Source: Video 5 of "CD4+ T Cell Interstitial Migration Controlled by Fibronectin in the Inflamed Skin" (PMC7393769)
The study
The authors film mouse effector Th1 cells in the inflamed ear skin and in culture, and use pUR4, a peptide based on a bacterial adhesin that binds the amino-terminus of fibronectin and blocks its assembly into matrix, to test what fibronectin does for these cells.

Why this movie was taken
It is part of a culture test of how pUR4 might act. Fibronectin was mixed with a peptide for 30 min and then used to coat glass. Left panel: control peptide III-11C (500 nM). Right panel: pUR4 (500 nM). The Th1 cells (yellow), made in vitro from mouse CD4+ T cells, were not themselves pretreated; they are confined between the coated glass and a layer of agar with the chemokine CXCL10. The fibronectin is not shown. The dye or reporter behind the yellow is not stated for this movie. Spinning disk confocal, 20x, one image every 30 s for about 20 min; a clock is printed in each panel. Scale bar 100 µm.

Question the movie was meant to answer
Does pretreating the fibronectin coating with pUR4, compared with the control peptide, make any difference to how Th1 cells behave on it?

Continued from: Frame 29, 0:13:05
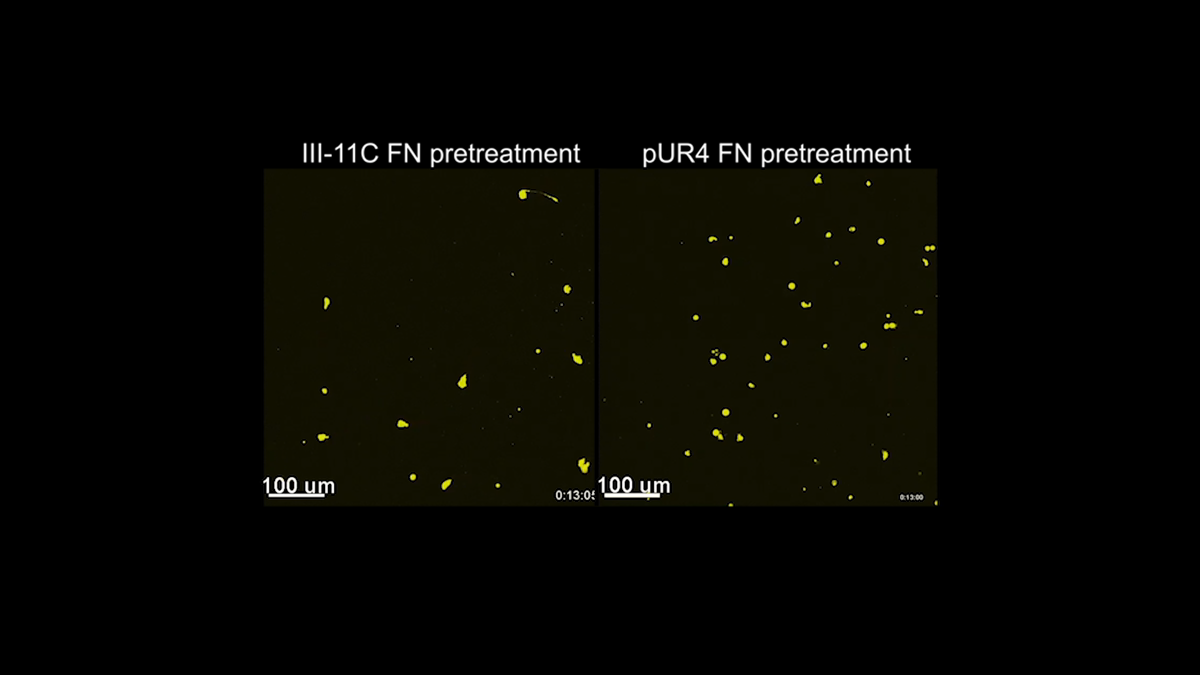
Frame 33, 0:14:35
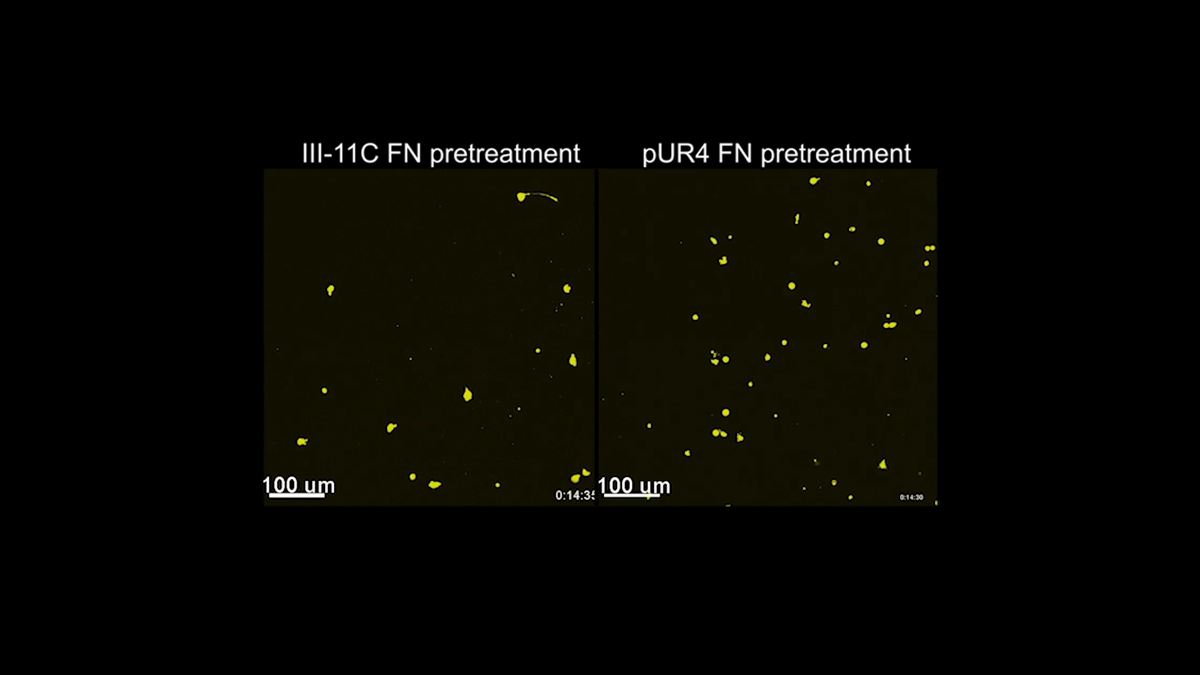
The Th1 cells on the control coating still turn polarity into travel, with six covering about 20 to 40 µm in 90 s on separate headings. The fastest, in the lower left, crawls straight over a small fluorescent speck fixed to the glass without slowing. The mid-field cell that had been going down and leftward switches to down and rightward, its uropod swinging behind it, while the upper-left cell keeps climbing. One near the right edge mostly pivots. This again favours chemokinesis over a shared gradient. The lower-right pair stretches into a narrow bridge and then parts, so their contact was brief and any adhesion weak enough for crawling to break. The tethered cell moves little and its thread stays bowed.

On pUR4-treated fibronectin, one cell becomes slender, another lobed and a third rounds up, nearly all in place. A lower-right cell looks small and dim, then reappears broad about 17 µm away; it may have left the focal plane, so its shape change is uncertain. Protrusion without travel still fits poor traction, but cell condition is not excluded.

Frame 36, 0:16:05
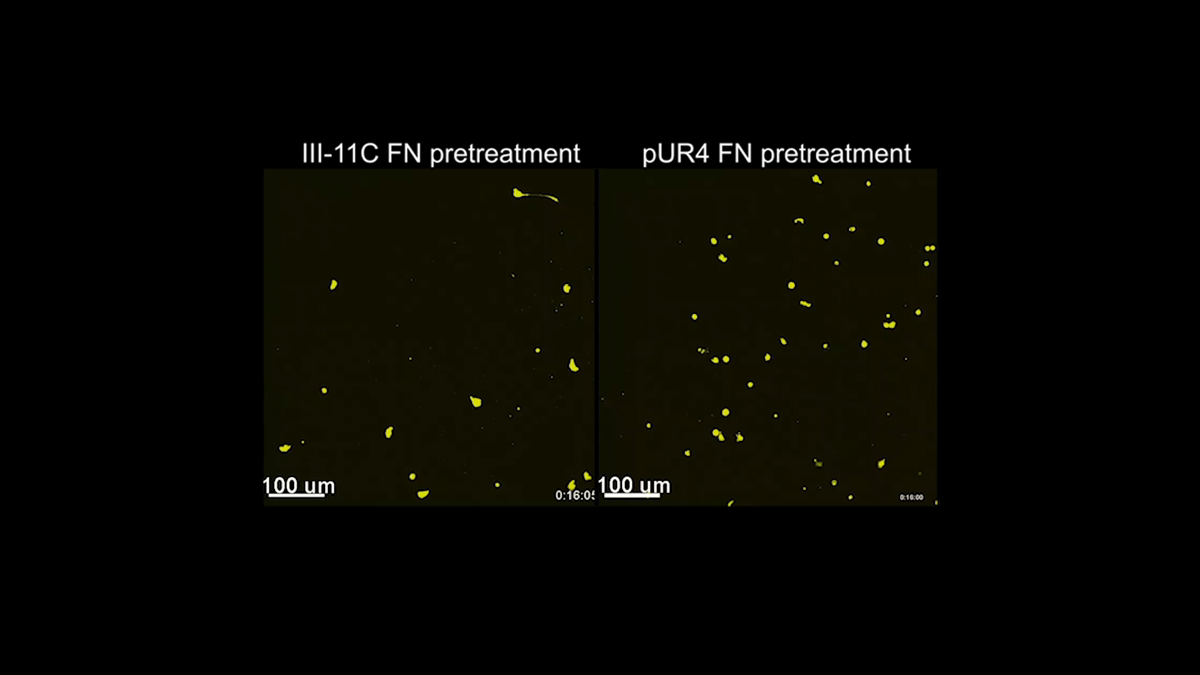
The Th1 cells on the control coating keep their rears moving with them as they crawl. The lower-left cell gains about 35 µm in 90 s and moves off the speck it had crawled over, which reappears behind its uropod. The speck was fixed there before the cell arrived, so it is not shed membrane: the narrow rear stays attached and follows. The mid-field cell advances about 20 µm down and rightward, and a lower one about 25 µm down and left. The upper-left cell climbs briefly, then bends and stalls. The tethered cell gains about 7 µm and its thread straightens without breaking or releasing, so its rear holds while those of its neighbours let go.

On pUR4-treated fibronectin, cells bend, lengthen or round up almost in place. The cluster of dim specks moves about 15 µm away from the two cells it had lain beside. It could be a dim migrating cell with patchy label or the drifting remains of a fragmenting one, so it does not settle whether weak traction or poor health limits travel.

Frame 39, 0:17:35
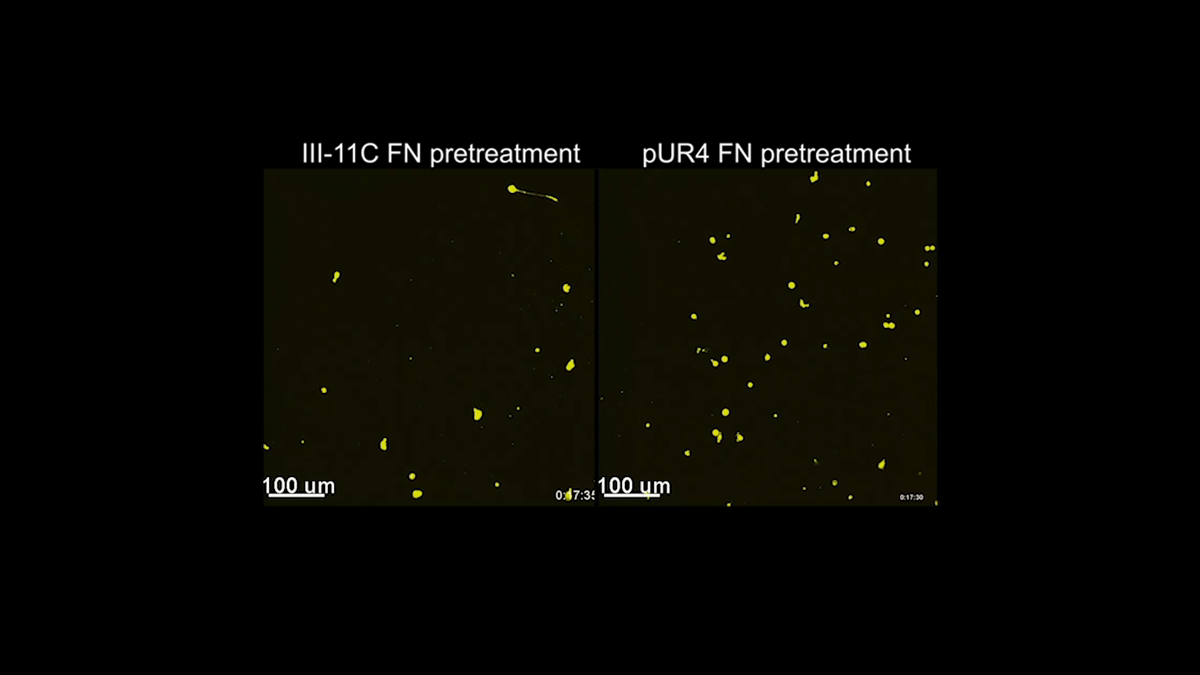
The Th1 cells on the control coating still pair polarity with travel. The lower-left cell covers about 35 µm in 90 s and is leaving the field with its uropod behind it. Two others gain about 20 to 25 µm, and the mid-field one straightens its course from down-rightward to nearly straight down. The upper-left cell stalls for about 30 s, then narrows and climbs with its uropod behind, so its pause was reversible.

The tethered cell draws about 10 µm farther from its anchor in the first minute, then stops and rounds up as its thread thins and straightens. Tension limiting its advance, which I had discounted, is plausible again, though rounding could also reflect lost polarity.

On pUR4-treated fibronectin, cells bend, reorient or round up with little displacement. The speckled object stays broken up and barely moves, which makes a fragmenting cell somewhat likelier. Another dim cell brightens and then nearly vanishes beside a fixed speck; it has faded and returned there repeatedly, so it is probably moving in and out of the focal plane rather than dying. Poor traction remains plausible, and health differences are not excluded.

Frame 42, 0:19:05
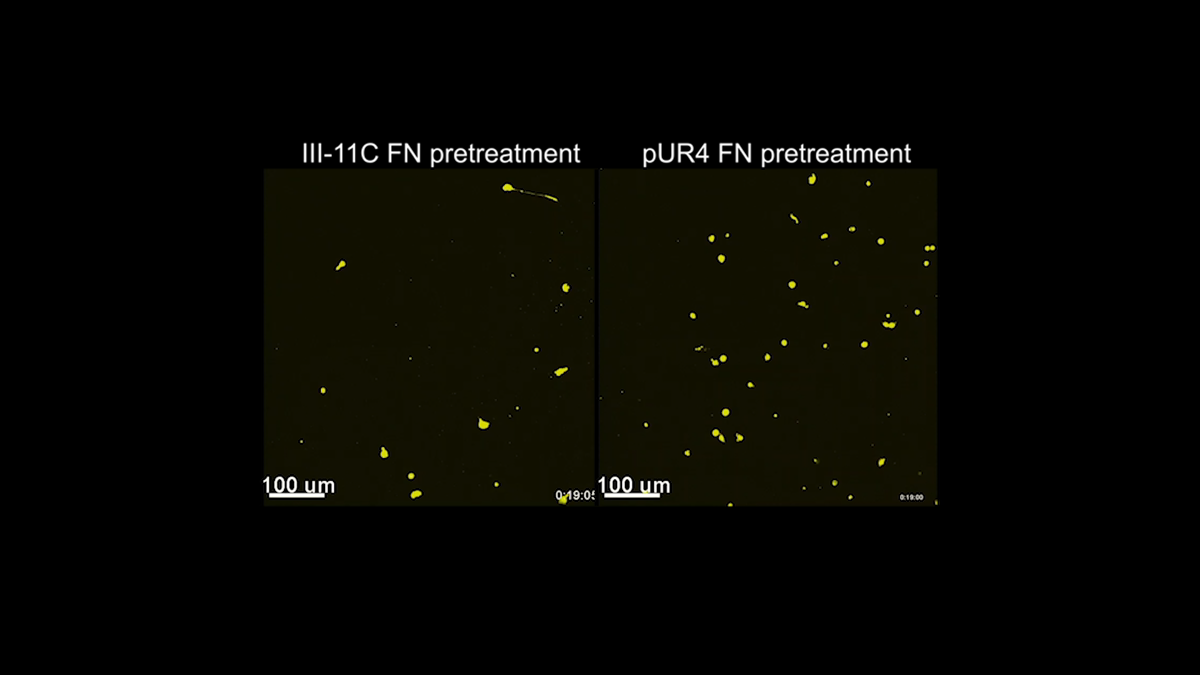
The Th1 cells on the control coating keep re-polarising and turning that into travel. The cell near the right edge first spreads into a lobed triangle, then one side wins: it lengthens and heads down and leftward, about 18 µm in 90 s, with a narrow uropod behind, probably as competing actin protrusions resolve into one front. The mid-field cell gains about 20 µm and swings its broad front rightward, while the upper-left cell climbs a similar distance. A notched neighbour reshapes without travelling. Separate headings still favour chemokinesis.

The tethered cell regains an elongated body within about 30 s, then advances roughly 10 µm while its tail tip holds. Its earlier stop therefore looks more like brief loss of polarity than a limit set by tension.

On pUR4-treated fibronectin, a lobed cell rounds up, another becomes slender and two touching cells flatten, all nearly in place. Shape change without travel still fits poor traction. The speckled object remains broken up, so poor health probably affects some cells.

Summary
Th1 cells confined between fibronectin-coated glass and CXCL10 agar crawl with a broad front and a trailing uropod, probably by coupling actin protrusion and rear contraction to the coating. On control fibronectin seven cells crawled freely, mostly at 10–25 µm/min, and two more entered later. They steered by shifting the front and letting the uropod swing behind, and sometimes stalled and re-polarised (0:17:35, 0:19:05). Headings varied minute by minute, but six of the seven ended clearly left of their start and five below it. I favoured random chemokinesis, yet a shared gradient remains open. Control round cells and specks shifted together by about 14 µm, mostly after 0:07:35, far too little to explain the crawling. An eighth cell crawled throughout around a fixed tail tip.

On pUR4-treated fibronectin most cells stayed in place, many bending, elongating and rounding. One cell ran about 120 µm by 0:05:35, then essentially stopped. One small round cell left its neighbour after 0:04:05 and travelled about 115 µm on a steady heading until it reached the edge near 0:11:05; with no clear uropod, it could have been crawling or carried.

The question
Partly. In these fields, pretreatment with pUR4 is associated with far less travel. By 0:19:05, or on leaving the field, the seven free control crawlers, out of about a dozen cells, had moved roughly 130–290 µm from their starts. Of roughly 30–35 pUR4-side cells, only the two above moved more than about 30 µm. Frames 0:10:05 and 0:14:35 show the same contrast midway. In the companion movie where the cells, not the coating, were pretreated, more than half of the tracked cells travelled on both the control and pUR4 sides, so peptide acting on the cells themselves is a less likely cause. The mechanism is not shown: altered fibronectin conformation (a study of this peptide proposes that it holds fibronectin extended [PMC4412574]), less fibronectin on the glass, poorer cell condition or uneven CXCL10 could each contribute. With one field per condition, different cell densities and no untreated coating in this movie, it cannot establish a general effect.

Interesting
1. Uropods on control fibronectin released differently: one stretched tail retracted whole (0:04:05), most short ones simply followed, and one held for 19 min while the body drew from about 40 to 90 µm from its anchor. This could mean patchy adhesion or variable contractility; uropod retraction is needed for persistent integrin-dependent T cell motility [PMC3153890]. I am confident of the events, not the cause. Test: image integrins, myosin and coating together, then inhibit each.

2. The pUR4-side runner stopped after 0:05:35 yet kept reshaping. It may have met a less supportive patch or lost chemokine drive. I am fairly sure of the arrest; its identity depends on tracking one cell. Test: label the fibronectin and CXCL10, and track many cells.

3. Many pUR4-side cells changed shape without travelling, and their typical outline covered a little over half the area of control-side cells (about 80–95 versus 150–165 µm²). This suggests weak spreading, with protrusion and traction uncoupled. I hold this moderately, since smaller or less healthy cells would look similar and one may have fragmented (0:11:35). Test: a viability dye, F-actin imaging, traction force microscopy and measurement of bound fibronectin and its integrin-binding sites.

